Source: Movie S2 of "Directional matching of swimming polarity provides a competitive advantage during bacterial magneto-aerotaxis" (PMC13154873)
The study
The authors load cultures into flat glass capillaries sealed at one end, so that oxygen enters from one side only, and film the dense band of cells (aerotactic band) that forms below the air-liquid interface (meniscus) under controlled magnetic fields.

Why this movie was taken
To test the effect of the blue light used for fluorescence imaging (GFP filter set, excitation 482/18 nm) on cells without magnetosomes. The strain is ΔmamAB, which is non-magnetic. The band mixes mNeonGreen- and mCherry-labelled cells, as it was recorded during competition experiments, but the image is dark-field (cells bright on black), so the labels are not told apart. The field mimics Northern Hemisphere polarity (400 µT). The meniscus is to the right. Yellow triangles are fixed position markers placed at the band's edges in the first frame. Dark-field light is on throughout; blue light is added from 5 s to 20 s. Recorded at 25 fps, 200x magnification; no clock or scale bar is visible in the two frames seen, and the timing of individual frames in this file is uncertain.

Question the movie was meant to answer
Do non-magnetic cells in the band respond to blue light being switched on and off, and if so, how?

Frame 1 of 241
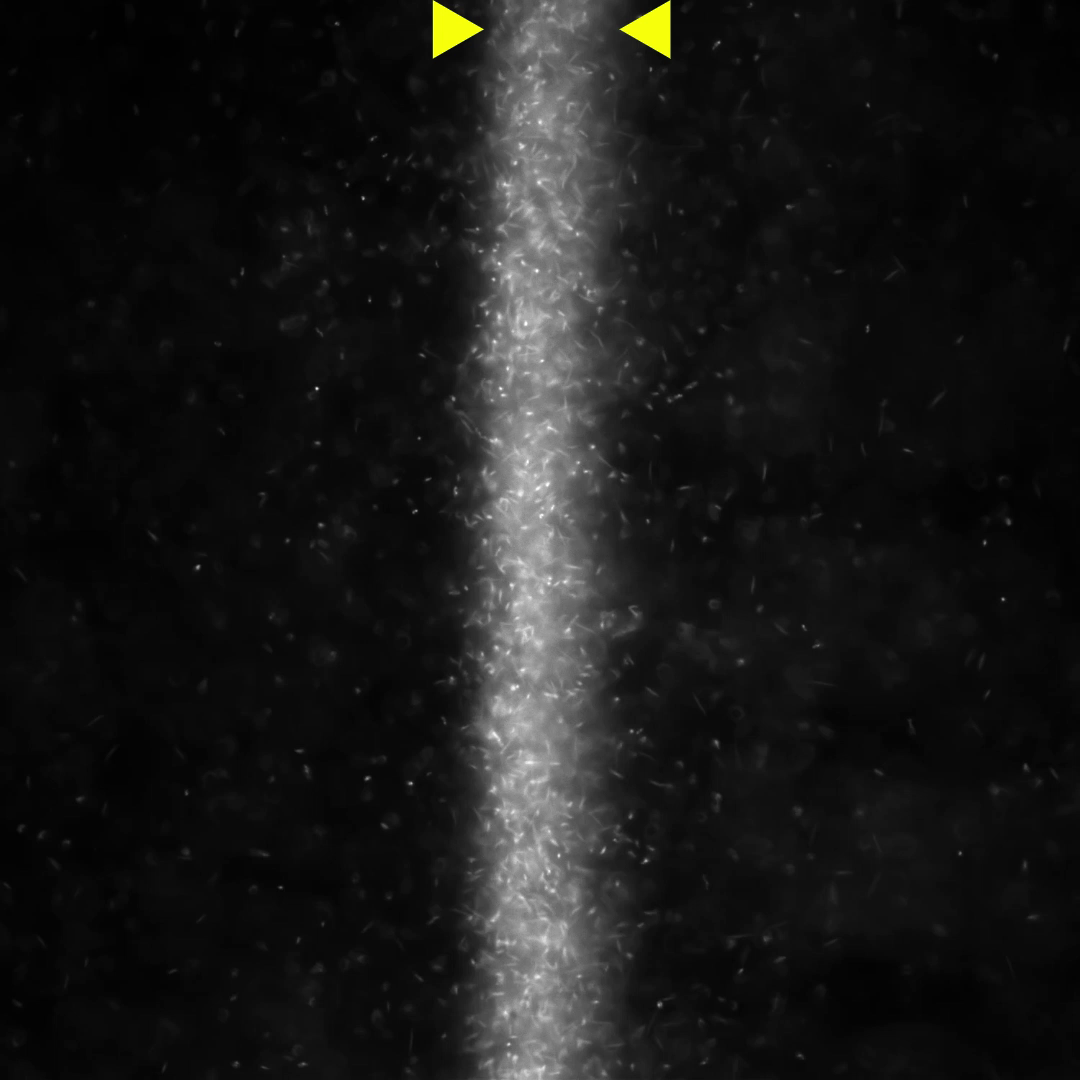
The ΔmamAB cells have gathered into an aerotactic band, a layer the population builds and holds in place by its own respiration and swimming. Oxygen diffuses in from the meniscus while the crowded cells consume it, creating a steep gradient: oxic toward the meniscus, nearly anoxic on the far side. *M. gryphiswaldense* is a microaerophile with a flagellum at each pole. In earlier work, its chemotaxis system was shown to control flagellar reversals, so cells that stray into too much or too little oxygen turn back.

Without magnetosomes these cells have no compass, so the applied field should not align them. The short cell bodies and streaks indeed point in many directions, although one still frame cannot show swimming direction or reversals.

Before the blue light, the band appears settled: it is dense, narrow and continuous, lies between the markers, and leaves only scattered cells on either side. The haze on the meniscus side is probably out-of-focus cells, perhaps because the band tilts through the capillary's depth.

The experiment asks whether blue light disturbs this balance. It might act through a photosensory input, flavin or porphyrin photochemistry, or impaired respiration that shifts the oxygen gradient. Any directed response would then not require magnetic alignment.

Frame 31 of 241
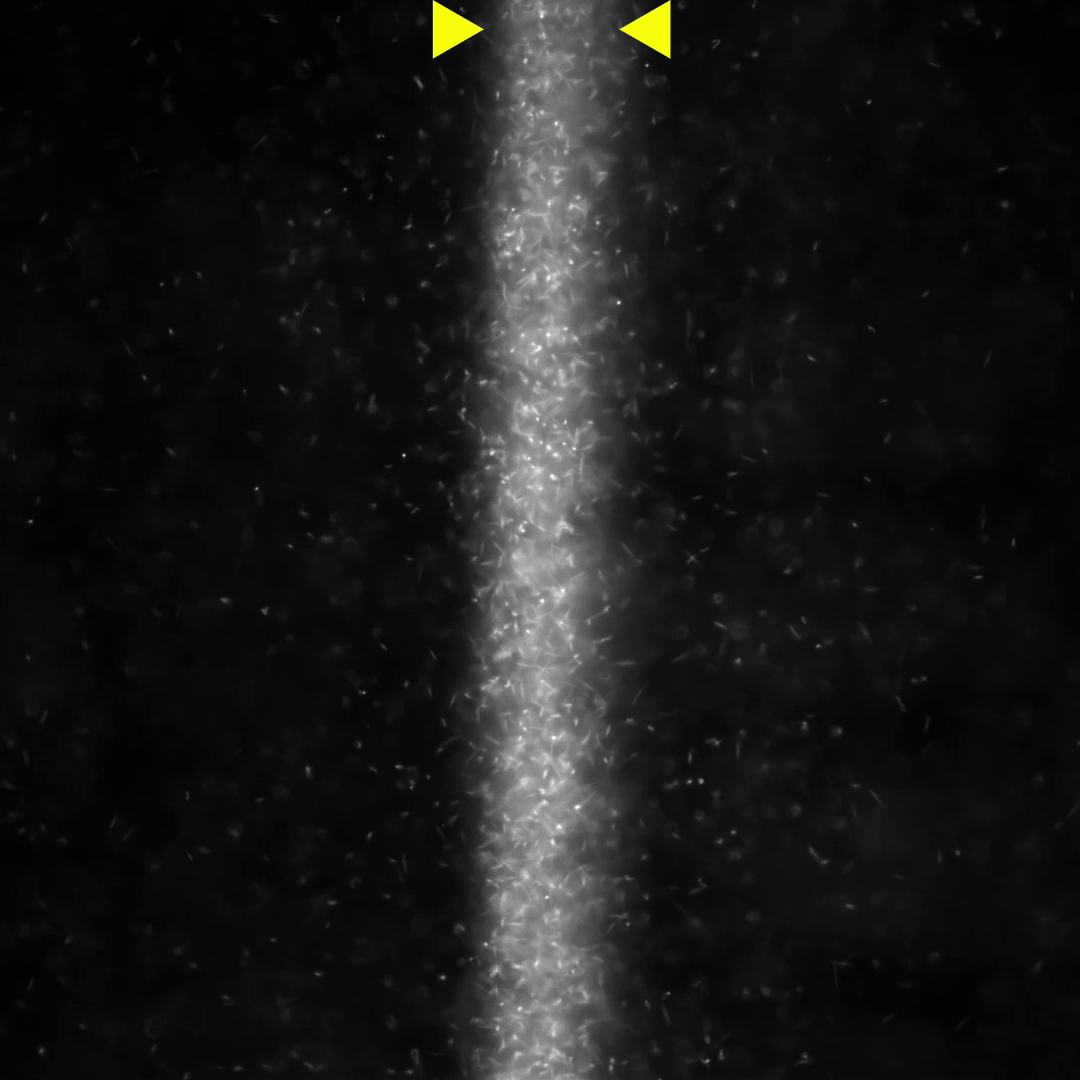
The ΔmamAB population holds its aerotactic band in a dynamic steady state. Individual bright cells sit in different places and orientations, yet the band keeps nearly the same width, density and position between the markers. Any displacement toward the meniscus is slight, about a fifteenth of a band width, and too small to call a response.

This persistence suggests that cells leaving the preferred oxygen zone are balanced by cells returning, probably through aerotactic reversals, while respiration continues to offset oxygen supply. The frames are too far apart to follow single cells through a reversal, so that mechanism remains inferred. Cell bodies still point in mixed directions, as expected without magnetosomes, and the flanks neither fill nor empty.

The blue light has not yet come on: the movie carries no light-on label here, and neither the background brightness nor the cell distribution has jumped. This stretch is therefore the dark-field-only baseline, and it suggests that dark-field illumination alone does not quickly disrupt the band.

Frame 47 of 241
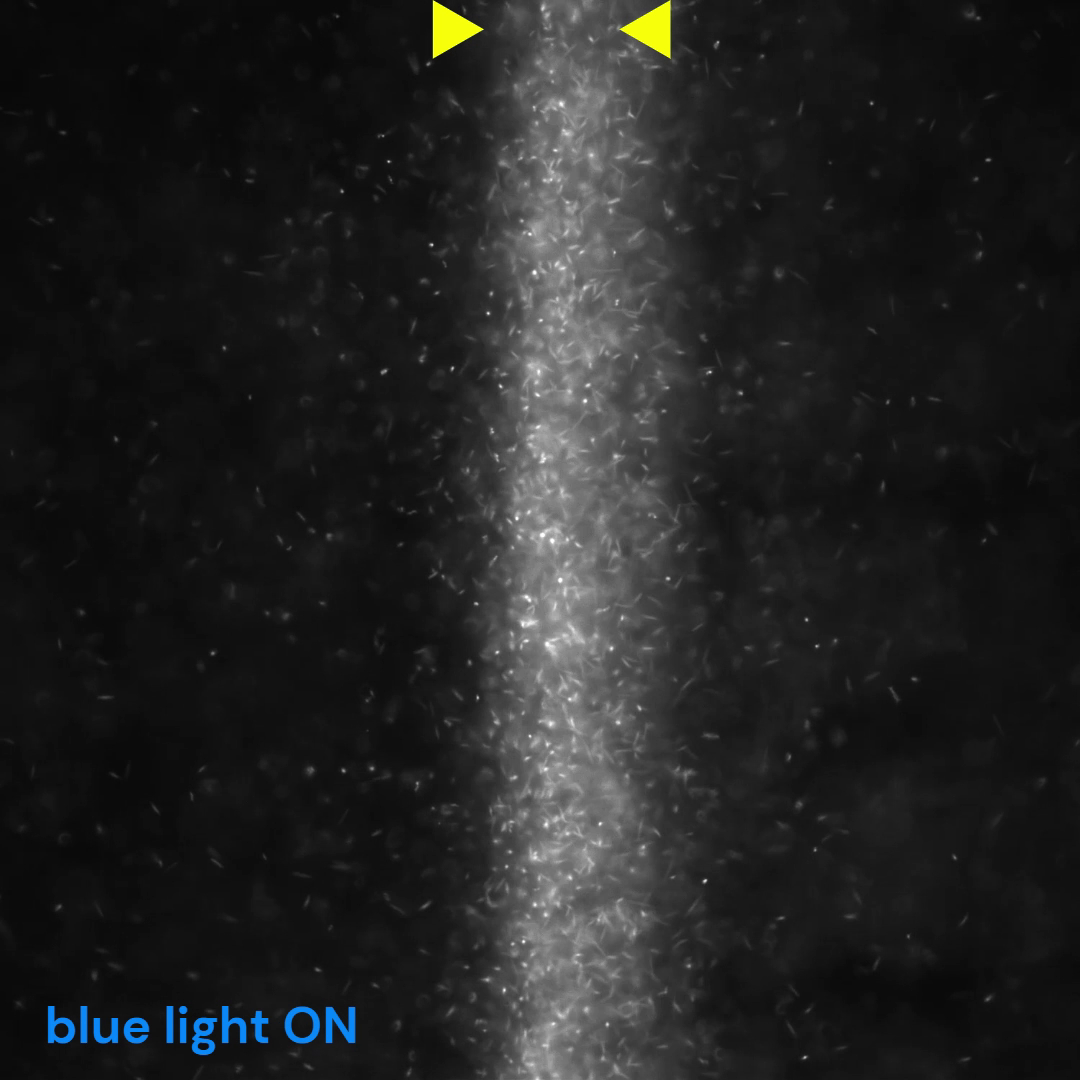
Blue light has disturbed the balance that held the band, and the ΔmamAB cells are now spreading toward the meniscus. The band stays compact just after the light comes on, then loosens progressively. Its oxygen-side edge moves past the marker as individual cells fill that flank, while the core thins and the anoxic-side edge shifts slightly the same way. If the onset is at 5 s, this takes only a few seconds, fast enough for redistribution by swimming. Cell bodies still point in mixed directions, so the net bias appears without visible alignment.

A general loss of reversals should spread cells more evenly to both sides. Blocked respiration would let oxygen penetrate deeper, which should push aerotactic cells away from the meniscus. The cells may instead be responding as if short of oxygen, perhaps because light disturbs electron transport sensed by energy taxis, or because photochemistry consumes oxygen locally. A direct photosensory response also remains possible.

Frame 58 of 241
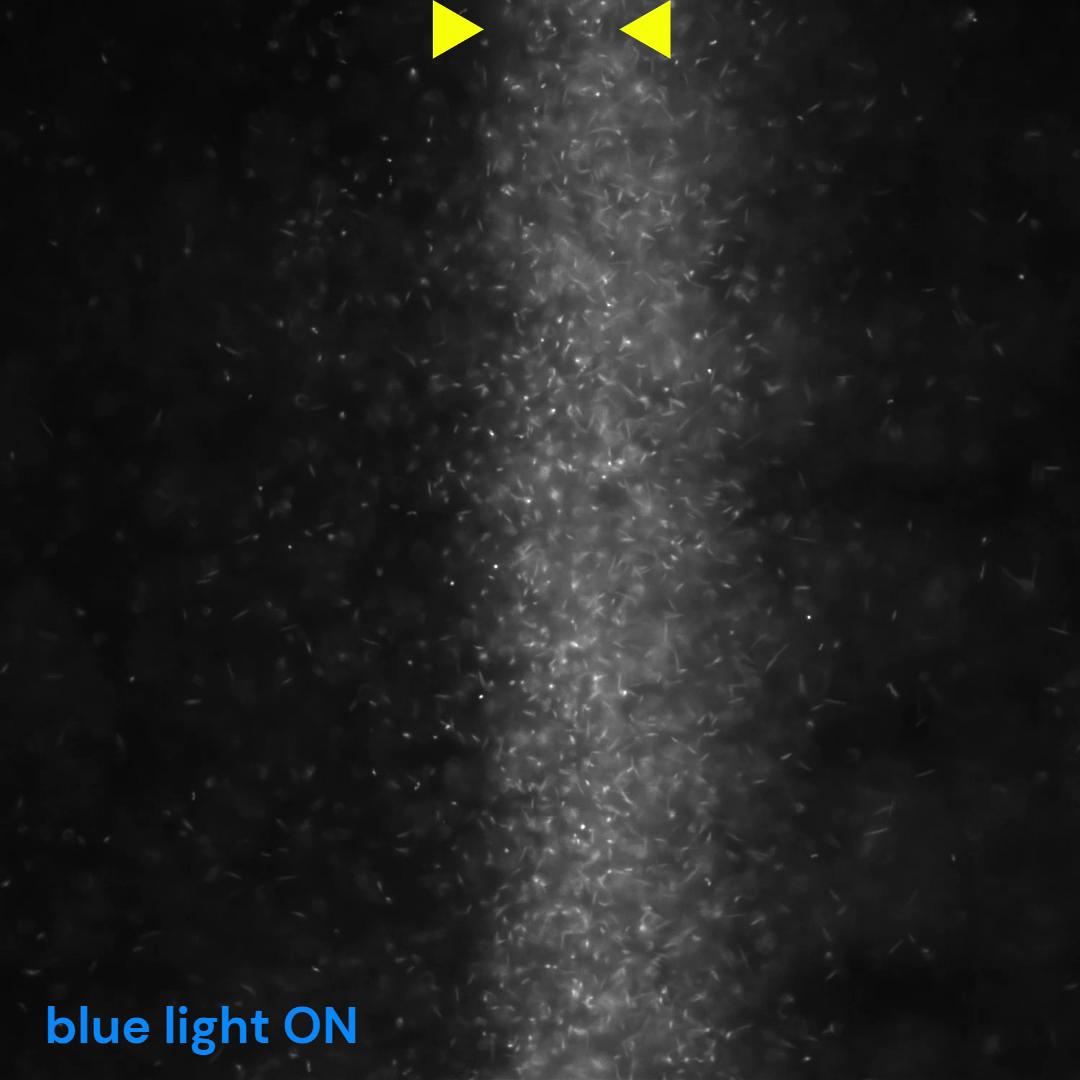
Under continued blue light, the ΔmamAB cells keep moving toward the meniscus, so the band broadens on one side rather than shifting as a block. The oxygen-side edge advances steadily, while the anoxic-side edge stays nearly in place and the dense core there thins out. This looks like redistribution of the same cells over a wider zone, since dark-field dimming here would follow from lower crowding and cells remain plentiful.

The asymmetry suggests that cells heading into higher oxygen are turning back later or less often, while the turn-back at low oxygen still works. That would shift the upper limit of the preferred zone before the lower one. If light were instead moving the whole oxygen gradient, the trailing edge should eventually follow, perhaps with a lag, so this alternative remains open. Cell bodies stay randomly oriented, which fits a bias in reversals rather than magnetic steering, but reversals themselves cannot be followed here.

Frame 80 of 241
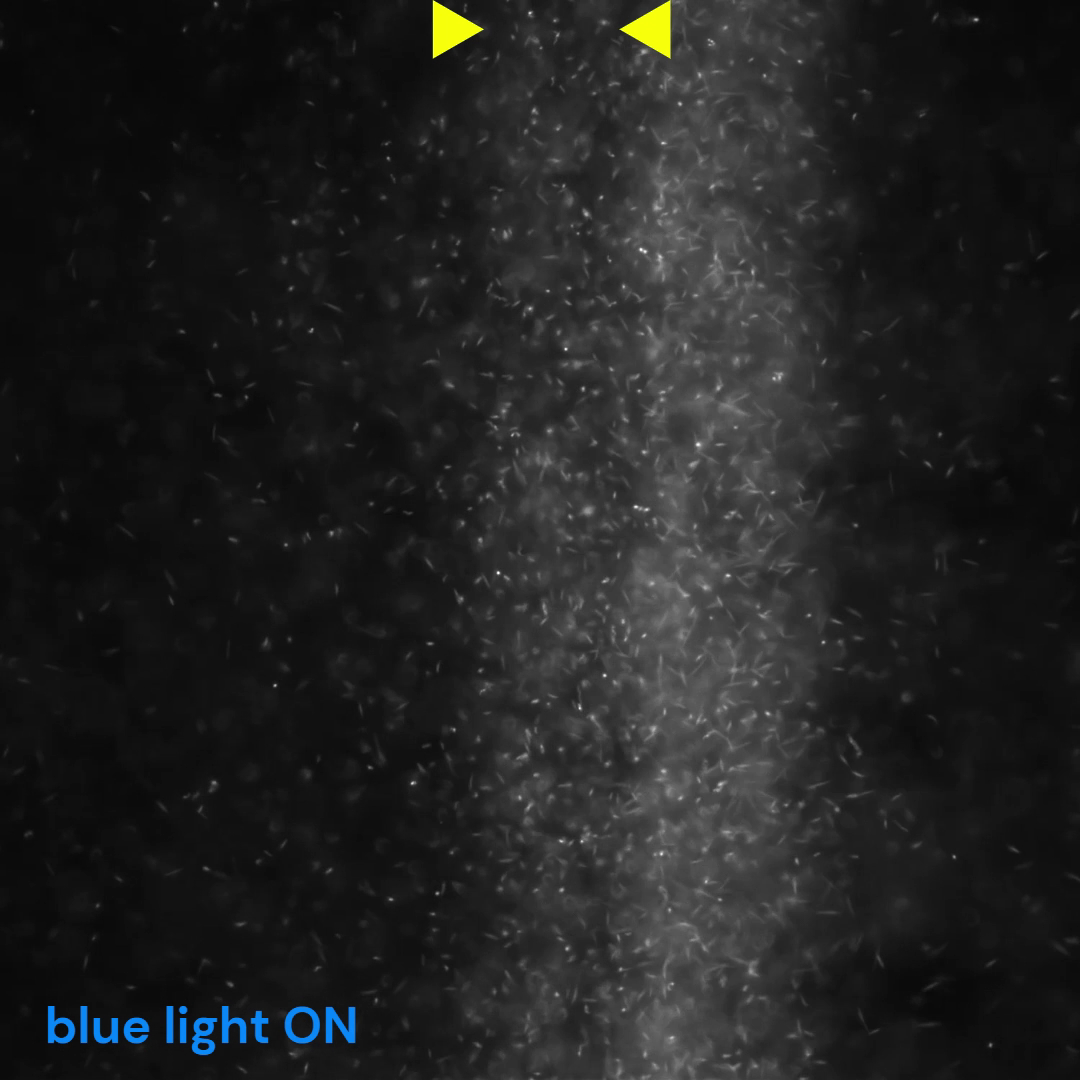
The ΔmamAB population is now relocating toward the meniscus, with most cells gathering into a new dense zone beyond the oxygen-side marker. The broadened band first spreads further, then its crowded part moves steadily up the oxygen gradient and becomes distinct from a sparser group still occupying the old site. Because the dense zone's rear now follows its front, the selective loss of turn-back at high oxygen, which the one-sided broadening suggested, cannot be the whole story.

The new zone has a fairly distinct leading edge, so cells probably still turn back there, as if light had moved their preferred zone rather than abolished aerotaxis. A shifted oxygen gradient or altered energy sensing would both fit.

The cells left behind may be slower, less responsive or differently lit by depth; the two labelled populations might also differ, but dark-field cannot tell. Mixed cell orientations persist, so no magnetic alignment is evident.

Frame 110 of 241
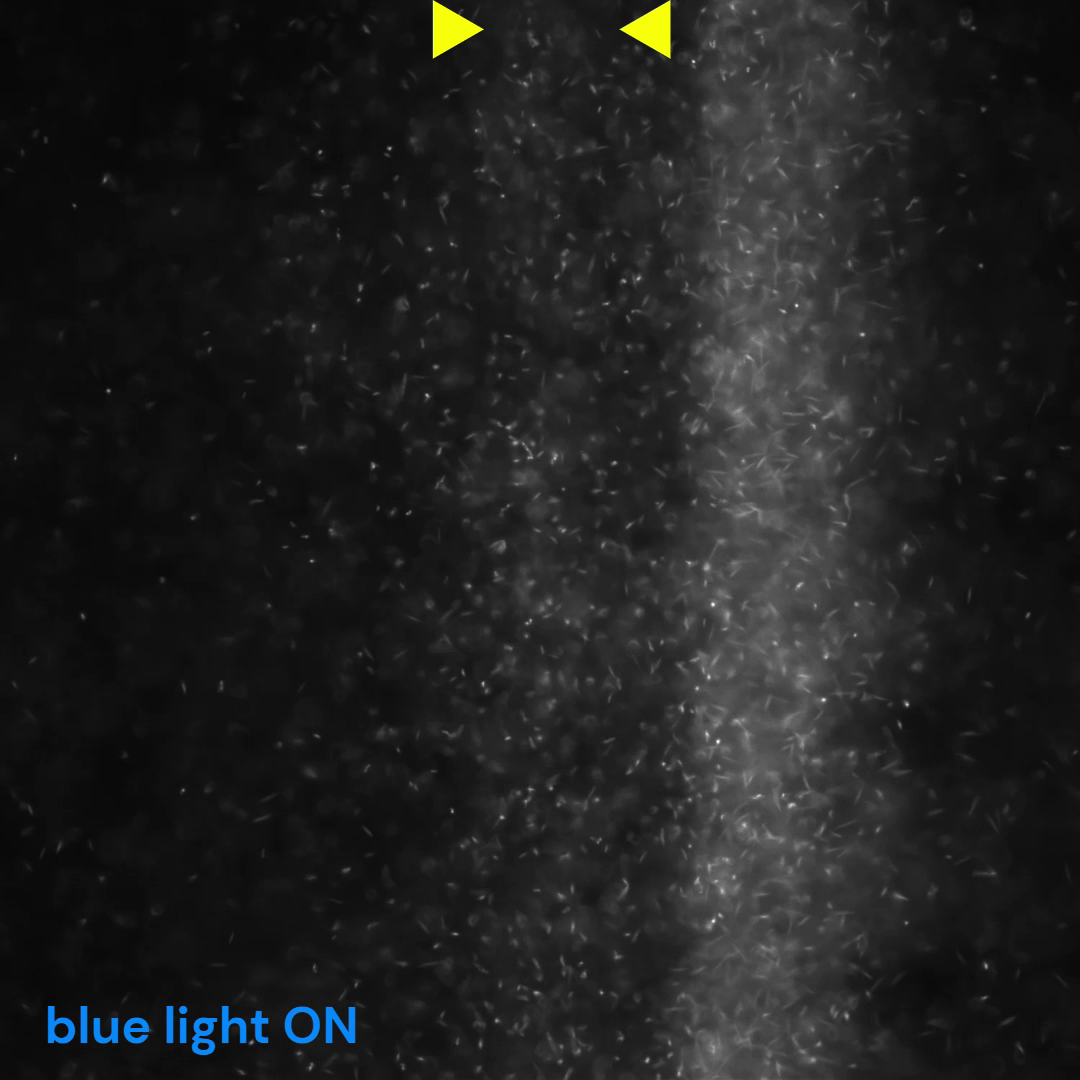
The ΔmamAB cells have rebuilt a compact aerotactic band nearer the meniscus, and its advance is gradually slowing. Both edges keep moving throughout, but by the end of the interval each advances about a third more slowly than at its start. The rear edge covers more ground than the leading edge, so the band tightens, and it becomes sharper as a thinly populated gap opens behind it. Most cells therefore seem to be held between new limits, probably by turning back on both sides, so aerotaxis appears to be retuned by the light, not lost.

Deceleration is what I would expect on approach to a new balance. Closer to the meniscus, oxygen supply is greater, and the band's own respiration would steepen the gradient until cells reach their shifted preference. A light-driven fall in oxygen could give the same pattern.

The group at the old site keeps thinning. Some of its cells probably join the new band, while others may disperse, since the oxygen gradient that held them should weaken once most consumers sit between them and the meniscus. Cell bodies remain mixed in orientation.

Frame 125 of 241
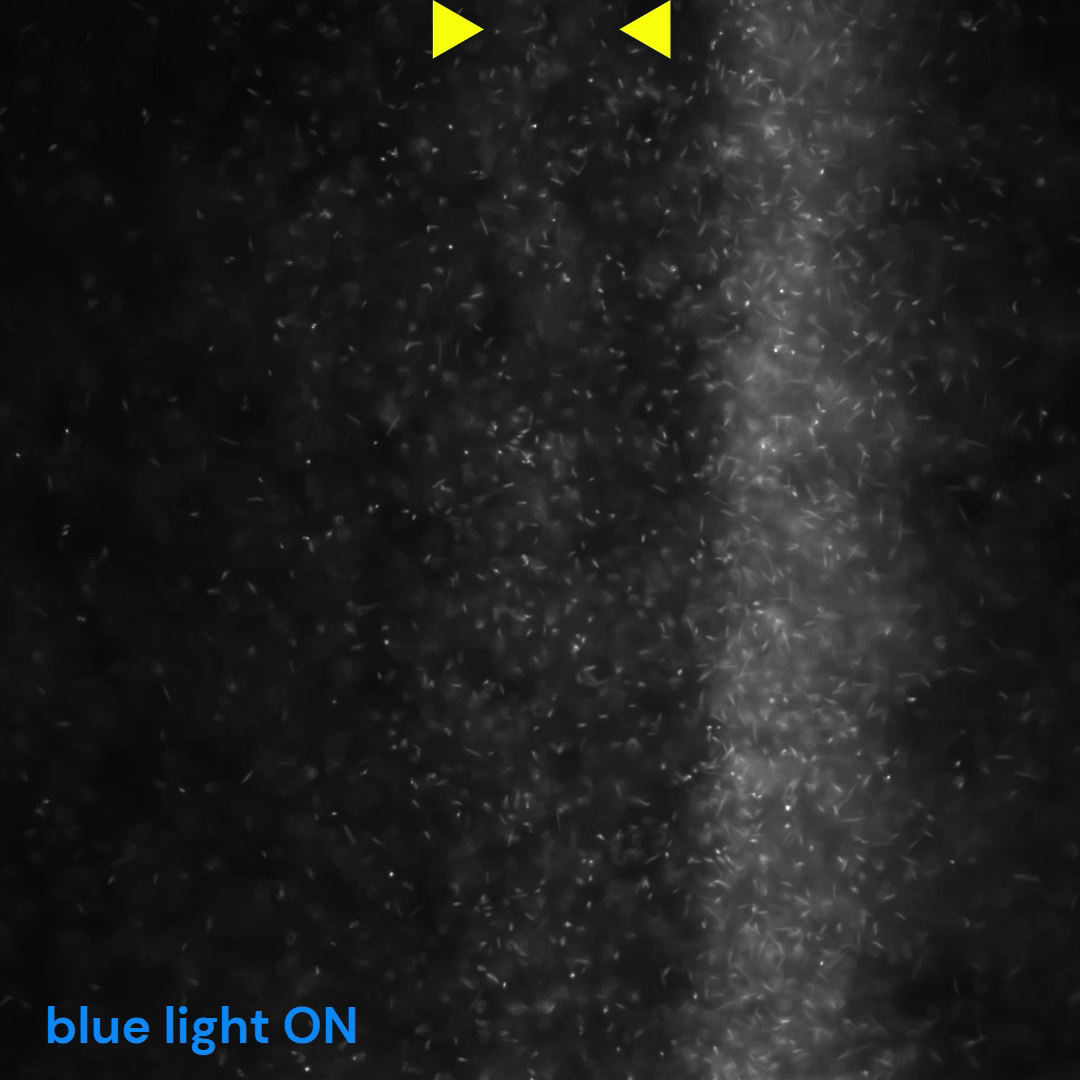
The relocated ΔmamAB band is still edging toward the meniscus under continued blue light. Each edge moves by a little over a tenth of the band's width, no faster than before, while the band keeps its compact shape and sharp rear edge. Individual cells are rearranged throughout, so the band is again maintained by turnover. It has slowed far below the speed of the first spreading but has not reached a new steady state. There is no drift back toward the old site, so the cells have not visibly adapted to the light so far.

The fast phase was probably cells swimming to a shifted preferred zone. The slow continued advance may be the oxygen gradient readjusting as the main consumers settle nearer the supply, though a gradually deepening light effect would look similar.

The sparse group at the old site persists with only modest further thinning. A small cluster within it stays in place throughout, so at least those cells are probably immotile or stuck to the glass. Most of their neighbours do change position, so immotility alone cannot explain the whole group; weak responsiveness remains possible.

